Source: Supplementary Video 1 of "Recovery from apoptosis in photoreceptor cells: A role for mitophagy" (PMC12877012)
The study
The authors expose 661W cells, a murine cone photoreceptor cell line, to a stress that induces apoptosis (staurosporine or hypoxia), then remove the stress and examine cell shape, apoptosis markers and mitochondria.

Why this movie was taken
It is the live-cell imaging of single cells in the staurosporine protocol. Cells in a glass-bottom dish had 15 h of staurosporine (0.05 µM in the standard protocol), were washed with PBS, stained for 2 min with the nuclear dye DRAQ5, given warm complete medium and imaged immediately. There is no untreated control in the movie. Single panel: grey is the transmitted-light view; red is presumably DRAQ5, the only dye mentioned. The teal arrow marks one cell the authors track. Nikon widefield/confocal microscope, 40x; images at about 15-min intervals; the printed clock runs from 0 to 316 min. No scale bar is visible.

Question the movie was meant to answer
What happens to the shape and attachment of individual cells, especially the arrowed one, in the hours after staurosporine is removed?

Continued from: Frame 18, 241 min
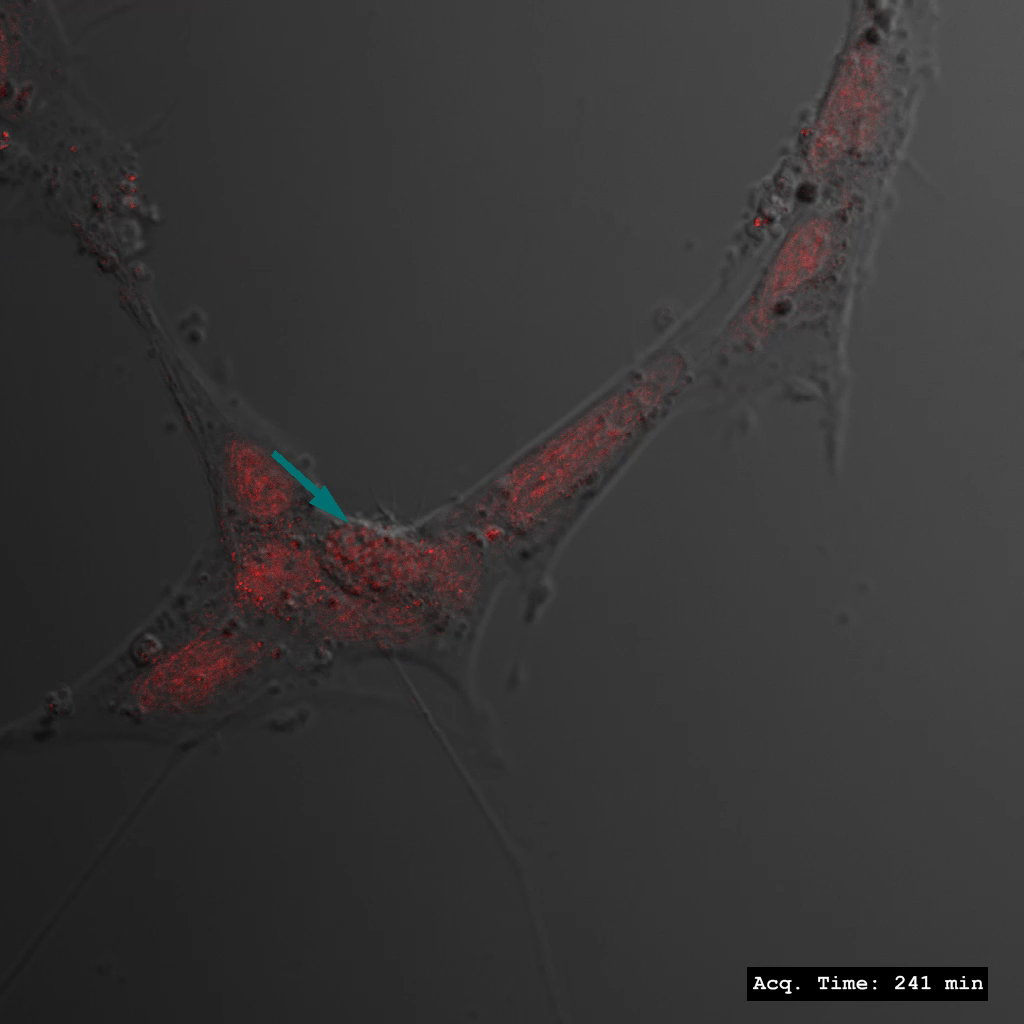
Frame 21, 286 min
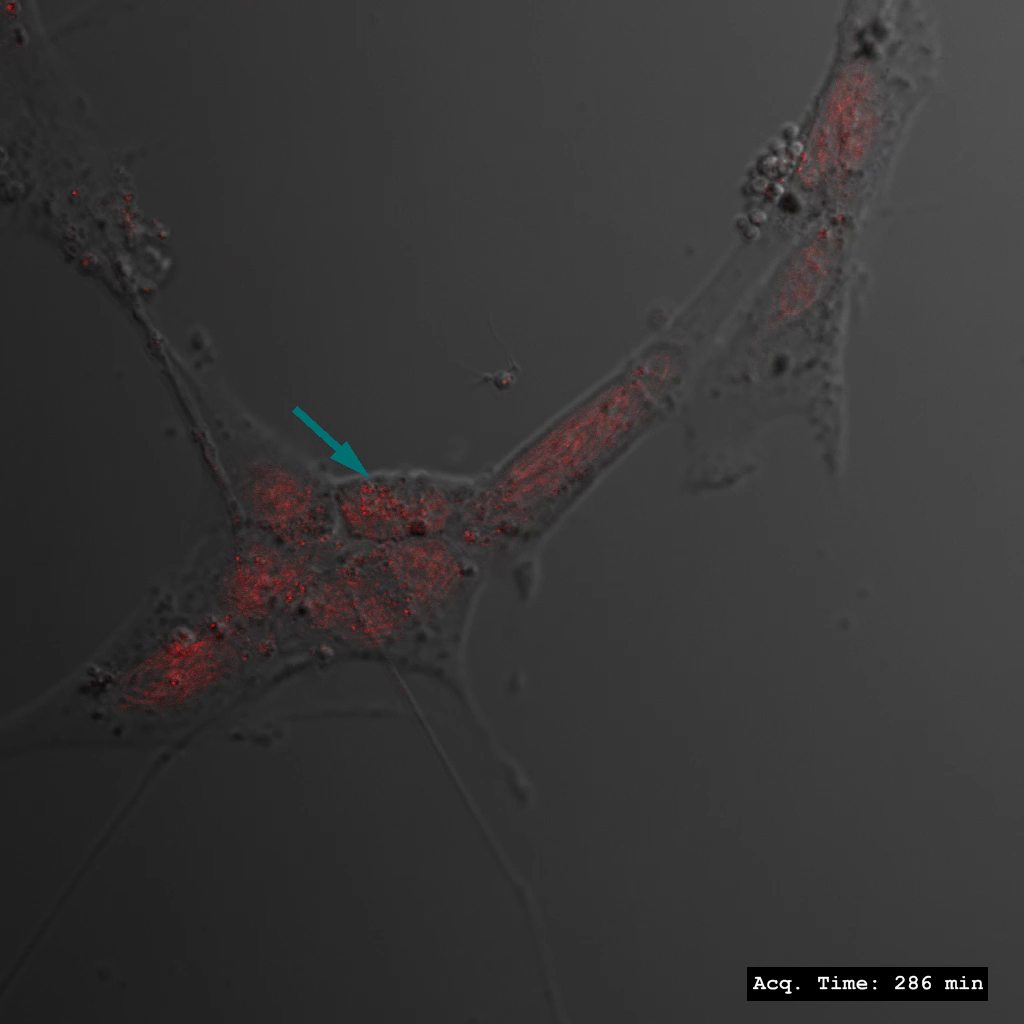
The arrowed cell spreads out of the cluster and takes up a flat position in the corner between the two arms, the strongest sign so far that its rounding was reversible. By 256 min it pushes past the old concave margin with ruffles and spikes reaching over open glass, probably driven by branched and bundled actin. The ruffles fold along a broader front at 271 min, and by 286 min they give way to a smooth, taut edge spanning both arms. This order suggests protrusion first, then new adhesions and actomyosin tension stabilising the edge.

The cell's dye-filled area is now a distinct oval, separated from the nuclei below, with bright puncta but no obvious condensed fragments; some puncta may be cytoplasmic. This weakens my earlier suggestion of engulfment and makes attachment to glass likely, though adhesions themselves are unlabelled.

Recovery remains uneven: on the outer arm, blebs swell into a grape-like cluster beside a still-intact nucleus, while a thin sheet spreads nearby.

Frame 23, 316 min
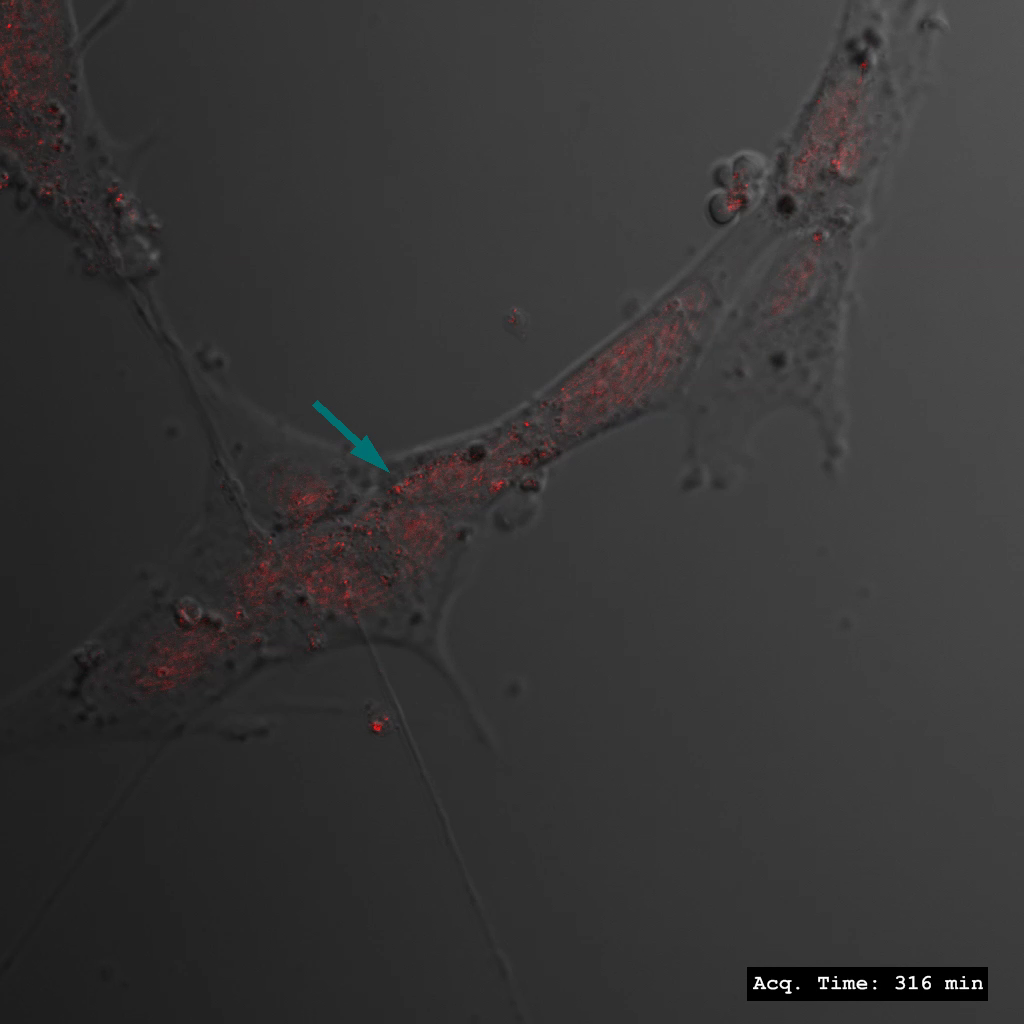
The arrowed cell goes from spreading to stretching, taking on the elongated, polarised shape of its neighbours. By 301 min it lengthens toward the neighbouring arm, and by 316 min its body tapers along it, the corner at its free edge pulled into one smooth arc. Its dye-filled area narrows in the same direction without obvious condensed fragments, as a nucleus would when actomyosin tension between new adhesions draws the cell out, though the dye is dimmer in every cell by 316 min, so fine chromatin detail is harder to judge. The adjacent nucleus slides farther along the arm, making room or being pulled by the same tension.

Recovery stays uneven. A bleb hanging from the arm's underside rounds up and swells, and on the outer arm the grape-like cluster becomes fewer, larger vesicles, probably by swelling or fusion. Dye spots show in these vesicles, as they did intermittently in the blebs there earlier, so dye-bearing material has not newly entered them; the nucleus beside them stays intact. At the far end of the other arm, a broad cell body with diffuse dye moves into view beside a still-blebbed region.

Over about five hours, a rounded, blebbing cell thus regained an adherent-looking shape, so that shape did not mean commitment to death. Without caspase or mitochondrial markers, how far apoptosis had advanced, and whether the cell survives long term, remain unknown.

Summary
661W cells keep their shape through a balance of actin cortex, contractile tension and adhesion, which staurosporine disturbs by inhibiting many kinases. At 0 min most cells were narrowed but attached, while the arrowed cell was round, rough and against a cluster, with a small dye-bearing body beside it. Attached cells responded first: by 31–61 min a large bulge had subsided and narrow strands were widening into smooth, concave sheets. Restored actomyosin tension probably drove this and the later pulling of cells along the arms.

The arrowed cell recovered late and unevenly. It rode onto its neighbours by 61 min, calmed by 91–136 min, blebbed again at 151–166 min and became a smooth sphere at 196 min. It then flattened and ruffled at 226–241 min, formed a taut edge by 286 min and stretched along an arm by 316 min. Protrusion thus preceded stabilisation, probably by new adhesions. Blebs persisted or enlarged on other cells, even where a thin sheet was spreading from the same arm, so recovery was not uniform.

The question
The movie answers the question partly. It shows clearly that the arrowed cell regains shape: round at 0, 61 and 196 min, ruffled and elongated at 241 min, smooth-edged at 286 min and tapered at 316 min. Most neighbours stay anchored and remodel throughout.

Reattachment is likely but inferred, because adhesions are unlabelled and the cell overlaps others, so it may grip neighbours as well as glass. Following its identity through 226–241 min also relies partly on the authors' arrow. Staurosporine can also give 661W cells raised, round bodies and long processes with little death [PMC4684327], so some of the starting shape may be a direct drug effect rather than apoptosis. Without caspase or mitochondrial markers, an untreated control or later imaging, the movie cannot show how far apoptosis had advanced, that washout caused the recovery, or long-term survival.

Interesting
1. The arrowed cell stays rounded for about 3.5 h, then spreads within roughly 75 min. It may need to rebuild damaged proteins or find a suitable foothold among neighbours. The delay is clear, but its cause is a guess from one cell. Test: image many isolated and clustered cells with LifeAct and a paxillin reporter, with or without cycloheximide or integrin-blocking antibody.

2. A bright, lobed nucleus becomes broader by 91 min and dims by about 60% by 166 min without visible fragmentation; its two nearest neighbours dim by roughly 30–45%, so much of the loss is general fading or dye redistribution. Chromatin compaction may have reversed, or the nucleus flattened as its cell spread; focus also fits. I have low confidence in reversal. Test: H2B and lamin reporters in z-stacks, with a caspase-3 sensor.

3. Dye-bearing bodies accompany recovering cells. One beside the arrowed cell lies on its opposite side by 46 min and shows no dye by 61 min; blebs on the outer arm hold dye spots on and off from 16 min and gather into large vesicles by 316 min beside an intact nucleus. They may be shed damage, local dying or fragments to be taken back, as HeLa fragments can rejoin the cell body after staurosporine is removed [PMC6170572]. The enlargement is clear; the contents and fate are unknown. Test: annexin V, a mitochondrial marker and a DNA-specific reporter, followed for 24 h.

